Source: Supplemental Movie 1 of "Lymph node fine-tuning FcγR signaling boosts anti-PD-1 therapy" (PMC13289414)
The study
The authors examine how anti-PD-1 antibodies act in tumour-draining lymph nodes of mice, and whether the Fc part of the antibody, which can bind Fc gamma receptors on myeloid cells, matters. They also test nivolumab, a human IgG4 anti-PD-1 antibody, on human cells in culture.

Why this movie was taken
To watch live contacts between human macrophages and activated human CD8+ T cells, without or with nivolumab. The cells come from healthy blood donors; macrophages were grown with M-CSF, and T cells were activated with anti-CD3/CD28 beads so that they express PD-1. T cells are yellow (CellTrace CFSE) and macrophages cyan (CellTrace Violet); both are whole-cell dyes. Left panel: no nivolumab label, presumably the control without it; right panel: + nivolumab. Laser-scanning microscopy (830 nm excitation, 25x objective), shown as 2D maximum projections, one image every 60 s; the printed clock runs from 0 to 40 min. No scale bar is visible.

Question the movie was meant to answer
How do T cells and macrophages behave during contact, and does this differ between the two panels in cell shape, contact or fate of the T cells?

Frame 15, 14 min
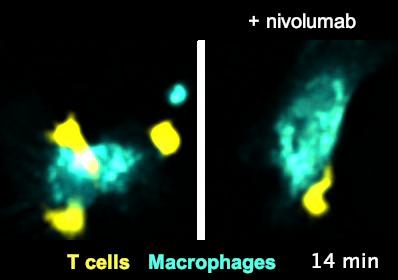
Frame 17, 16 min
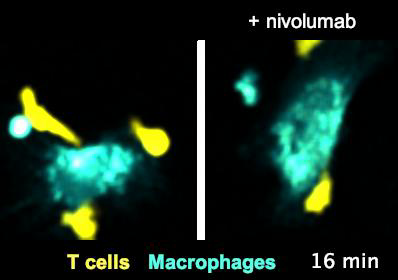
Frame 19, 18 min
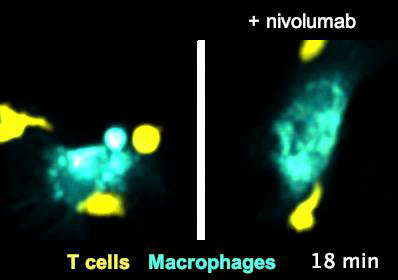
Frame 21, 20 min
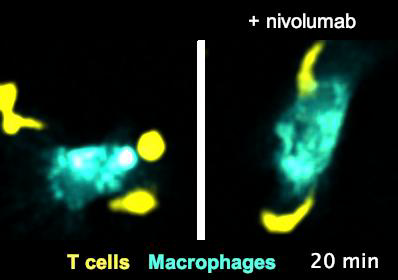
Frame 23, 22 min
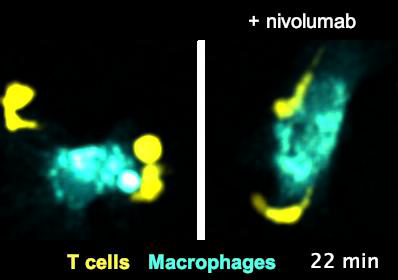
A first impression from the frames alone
Two of three nivolumab T cells push their fronts outward but stay moored by long thin rears; no control T cell stays moored this long. Seen: the first cell keeps a tail toward the macrophage's lower end from about 14 min, and the second from about 22 min. Both tails are present at 40 min, with visibility gaps. The bodies meanwhile stretch, recoil, bend and pivot. In the control, every contacting cell moves off, and the best matched tail is shorter, thicker and lasts about ten minutes. Known: nivolumab can bind PD-1 with its Fab arms and Fc gamma receptors, especially FcγRI, with its IgG4 Fc. Inference: bridges that keep re-forming at the uropod would let the cell crawl but not leave, so it is retained without being arrested or engulfed. One macrophage per panel cannot prove this.

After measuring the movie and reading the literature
Antibody-coated T cells trailing thin tails beside a macrophage
With nivolumab, 2 of 3 T cells at one macrophage kept thin tails pointing back at it to the end of the movie, but the tails slid instead of staying anchored, control T cells also lingered and stretched as far, and the paper already reports the elongated shape.

What cannot be tested here comes first: whether nivolumab causes the tails, and whether antibody bridges sit in them. There is no antibody label, no Fc-block movie and one macrophage per panel.

Human CD8 T cells crawl over and around each macrophage. In the nivolumab panel, 2 of 3 contacting cells keep thin, dim rears pointing back at the macrophage and still have them at 40 min; the third also draws a tail but leaves. The tails move coherently with the cells and are not repeated frames. Applying one rule to both panels, thin processes toward the macrophage appear in 18 events over 80 nivolumab cell-frames against 2 over 99 control cell-frames, and 11/78 against 4/100 at a stricter threshold. That supports the first reader, although the events come largely from the same two cells and thick control tails are missed.

'Moored' overstates it. The second cell's tip slides about 90 px along the flank between frames 23 and 41, about three rounded-cell diameters; the first slides about 57 px up to frame 31 and is nearly still only from about 27 min. The first tail is unresolved at frames 34, 38 and 39, then meets a macrophage process at frames 40-41. The second ends short of the bright soma, near very faint dye, so macrophage or dish attachment is undecided there.

The control claim fails as worded. One control cell points a tail at the macrophage for about ten minutes, but the crop cuts its body from frame 19. Another stays 0-6 px from the soma from frame 28 to the end. The longest control cell (81 px) matches the longest nivolumab cell (79 px).

The paper cites this movie for more elongated T cells with nivolumab, quantifies length, and finds the effect gone with Fc block; conjugates follow. The lower images of Fig 4E appear to show this movie, including both tailed cells. Tail shape therefore lies within the reported phenotype; rear dwell and detachment were not found in the passages, Fig 4 or supplement text.

The nearest outside case is rituximab-coated B cells, which concentrate antibody at uropods that macrophages capture, but which also squirm on a dish-adherent uropod with shape changes independent of rituximab. Slow uropod retraction, possibly strengthened by FcγR adhesion, is the best account. Scoring rear-tip motion and detachment time in the authors' existing control, nivolumab and Fc-block movies would test it.

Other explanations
1) Antibody bridges re-forming at the uropod. For: more thin-tail frames with nivolumab; first cell's tail meets a macrophage process at frames 40-41; Fc-block-sensitive conjugation and elongation (Fig 4B,C,F); rituximab concentrates at B-cell uropods in another system (PMC3022012). Against: no antibody label; tips slide (also compatible with re-forming bonds); 1 of 3 nivolumab cells leaves; equal maximum length; control cells also linger. About 0.2.
2) Rear stuck to the dish. For: tails stop 2-24 px short of visible lamella in several frames at the stricter threshold; opsonised Ramos cells squirm with a substratum-adherent uropod, and their shape changes are independent of rituximab. Against: macrophage process met at frames 40-41; very faint dye near the second tail. About 0.25, overlapping the best explanation.
3) Chance and cropping: two cells at one macrophage, with control cell A cut by the frame. For: checks. Against: the same rule in both panels still favours nivolumab at all four settings, though events are clustered in 2 cells. About 0.45 as a main source of the panel contrast; this rival can hold together with the others.
4) Imaging artefact: no adjacent frames identical, tails move coherently; rejected for existence, not for exact width.

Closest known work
PMC13289414 (source, opened): nearest. Same cells; Fc-block-sensitive conjugation and elongation. Left as new: only that thin rears persist and slide while the cell stays motile, in 2 of 3 cells.
PMC3022012 (opened, passages): rituximab-coated Ramos B cells with RAW macrophages; antibody concentrates at uropods, cells squirm on an adherent uropod, macrophages capture antibody-rich uropods. Same: motile, rear-anchored opsonised lymphocyte. Differs: B cell, CD20, trogocytosis, mouse line.
PMC6006217 (opened, passages): IgG4 S228P anti-PD-1 cross-links PD-1 and FcγRI and drives phagocytosis of PD-1+ T cells. Differs: no live tails.
PMC3153890 (opened, one passage): uropod retraction is needed for persistent integrin-dependent T-cell motility; offers an antibody-free reason for held rears.

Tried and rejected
Fixed anchor: rejected for the second cell throughout and for the first before about 27 min. Greater maximum length with nivolumab: not seen here. Uniquely thin nivolumab tails: not supported, one brief control tail is as thin. Measurement that went the other way: the thin-process count favours nivolumab at all four settings. Automated tip finding fails at frames 27, 28, 30 and 39-41 for one or both cells (narrow front or merged bodies); those were checked by eye. Control identities through the cluster at frames 22-27 are ambiguous, so no total dwell is given. Searches found no report of anti-PD-1 rear tethering of T cells to macrophages, in titles and abstracts only.

